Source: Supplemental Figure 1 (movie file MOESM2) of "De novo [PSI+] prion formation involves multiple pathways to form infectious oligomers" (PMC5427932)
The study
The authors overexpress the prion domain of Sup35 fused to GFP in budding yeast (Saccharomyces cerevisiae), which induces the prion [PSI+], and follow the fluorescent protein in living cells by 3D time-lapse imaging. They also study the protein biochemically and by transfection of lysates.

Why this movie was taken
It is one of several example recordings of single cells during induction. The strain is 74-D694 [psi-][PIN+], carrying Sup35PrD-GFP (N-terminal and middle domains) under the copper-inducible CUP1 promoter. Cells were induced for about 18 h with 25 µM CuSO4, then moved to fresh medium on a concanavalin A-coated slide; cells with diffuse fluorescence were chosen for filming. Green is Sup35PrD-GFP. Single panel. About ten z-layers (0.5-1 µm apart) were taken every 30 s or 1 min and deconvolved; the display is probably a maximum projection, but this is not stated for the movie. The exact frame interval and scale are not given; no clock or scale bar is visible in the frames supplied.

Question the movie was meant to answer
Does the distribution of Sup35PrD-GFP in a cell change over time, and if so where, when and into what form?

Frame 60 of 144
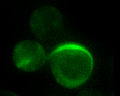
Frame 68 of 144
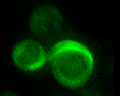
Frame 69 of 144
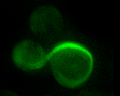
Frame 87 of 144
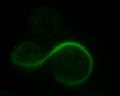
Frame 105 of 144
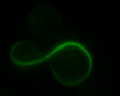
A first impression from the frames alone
One apparent Sup35PrD-GFP strand runs through the neck and stays there to the end. Seen: the larger cell's arc reaches the neck around frames 60-66. From about frame 70 a continuous line runs through the neck into the smaller cell and persists to frame 144. Established: [PSI+] is normally inherited as small Hsp104-generated seeds, and large aggregates tend to stay in the mother. Inference: a bundle spanning two cells would be an unusual way to share prion material and might obstruct septation. Continuity is in projection only, so two overlapping bundles remain possible.

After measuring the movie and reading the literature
Prion strand bridges two joined yeast cells
In one pair of joined yeast cells, prion-forming protein that had first been seen as separate structures in each cell came to form an apparently continuous bundle across the narrow neck about an hour into filming, and it stayed there until the recording ended about 80 minutes later.

What could not be tested comes first. The movie is a collapsed 3D stack with no membrane or septin marker and no bleaching, and no separation is seen. Whether the strand is one object, whether the neck is open, whether material is exchanged and whether septation is blocked are all untested. Everything below concerns one pair of cells.

Large visible Sup35 aggregates are reported to stay in the mother cell. In this pair, a bright bundle in the larger cell reaches the neck and seems to carry on into the smaller one. The neck is darker than the larger cell's interior before frame 60 (ratio 0.51) and rises to 1.39, 2.29 and 5.40 in later periods. The onset falls between frames 59 and 60. From frame 70 the neck ridge is at least twice its surroundings in 75 of 75 frames. Saturation, repeated frames and global brightness changes do not explain it.

It did not start as one visible strand. The smaller cell had its own focus, then a rod; in 0 of 23 frames (39-61) did its brightest streak reach the neck side, and its direction was scattered (order 0.19). After linking the direction fixed on the neck (0.82, then 0.98). Later both cells hold loops meeting at the neck.

Some measurements go against the reading. Continuity dips to about half in 5 of 31 frames of 70-100, and a notch persists at 111-115. Two bridge scores fail to separate frames 70-100 from the other movies. The rod was already roughly neckward at 57-60, so capture by the arriving arc is not shown. The rise in the smaller cell's share of signal is open to bleaching and projection.

The best explanation is a bundle in an open neck, about 65%; bundles abutting a thin septum remain possible, about 25%. None of the other three movies shows a bridge, but each shows a different pathway.

The paper prints this same cell in Figure 2a, row I, where the line through the neck is obvious. The text read calls the pathway a single focus maturing into a ring, and describes no spanning strand. Related papers that were opened describe rings and lines within one cell, and ten title-and-abstract searches found no other report.

So the sight itself is already printed. What is left is the order of events: a separate rod first, then an apparent link. The original z-stacks would settle whether it is one object or two.

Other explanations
1. Two bundles ending on either side of a closed septum, aligned in projection (about 25%). For: each cell had its own structure first, a notch remains to 111-115, 5 of 31 early frames have a half-depth dip, later loops each close at the neck. Against: abrupt onset; ridge contrast at least 2.08 in 75/75 frames; late minimum at least 0.70 of flanks. A thin septum would not be resolved, so not excluded.
2. Overlap above or below the neck in z (about 5%). Against: the line crosses at the contact point and stays there about 80 frames.
3. Blur, deconvolution, saturation or brightness artefact (about 5%). Against: within-frame ratios and unsaturated frames, no such ridge seen in S2 or S3. For caution: two bridge scores did not separate frames 70-100 from controls.
4. One mother bundle simply grew into the daughter (a sub-case of the open neck). Against: the daughter rod was there before contact. An unseen thin strand or seed crossing earlier is not excluded.

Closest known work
Nearest: PMC5427932 (source, opened): same cell, spanning line plotted in Fig 2a, not described in the text read. What is left as new is only the order of events: a separate small-cell rod before the link, and the later loop in each cell.
PMC9321047 (passages read): same protein and group; large visible aggregates said to be retained in the mother, and propagons possibly too large for the neck. Differs: no spanning bundle in the passages read.
PMC4287349 (passages read): Sup35NM lines extend from a perivacuolar dot to the periphery and form rings, within one cell.
PMC3098188 (passages read): peripheral ring collapses around the vacuole; ring cells bud [PSI+] daughters; no cross-neck ring in the passages read.
PMC5639836 (authors' commentary): tried, not in the open collection.
Ten searches found no report, limited to titles and abstracts of open papers.

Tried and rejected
Fixed-axis neck score: 0.83 in frames 70-100 against 0.92 (late S2) and 0.85 (late S3), no separation. Widest-path score: above 1 in 0/31 frames of 70-100. Both probably fail because the cell references include strand, but that was not verified; the 70-100 claim rests on the ridge measures, which were not run on the control movies. Rise in the small cell's share of signal: rejected as proof of transfer. Rod 'capture' on contact: weakened, because the rod was roughly neckward at 57-60. Narrowing of the small-cell loop (height about 27 to 18 px): a loop turning edge-on or cell shrinkage, not decidable without an outline channel.

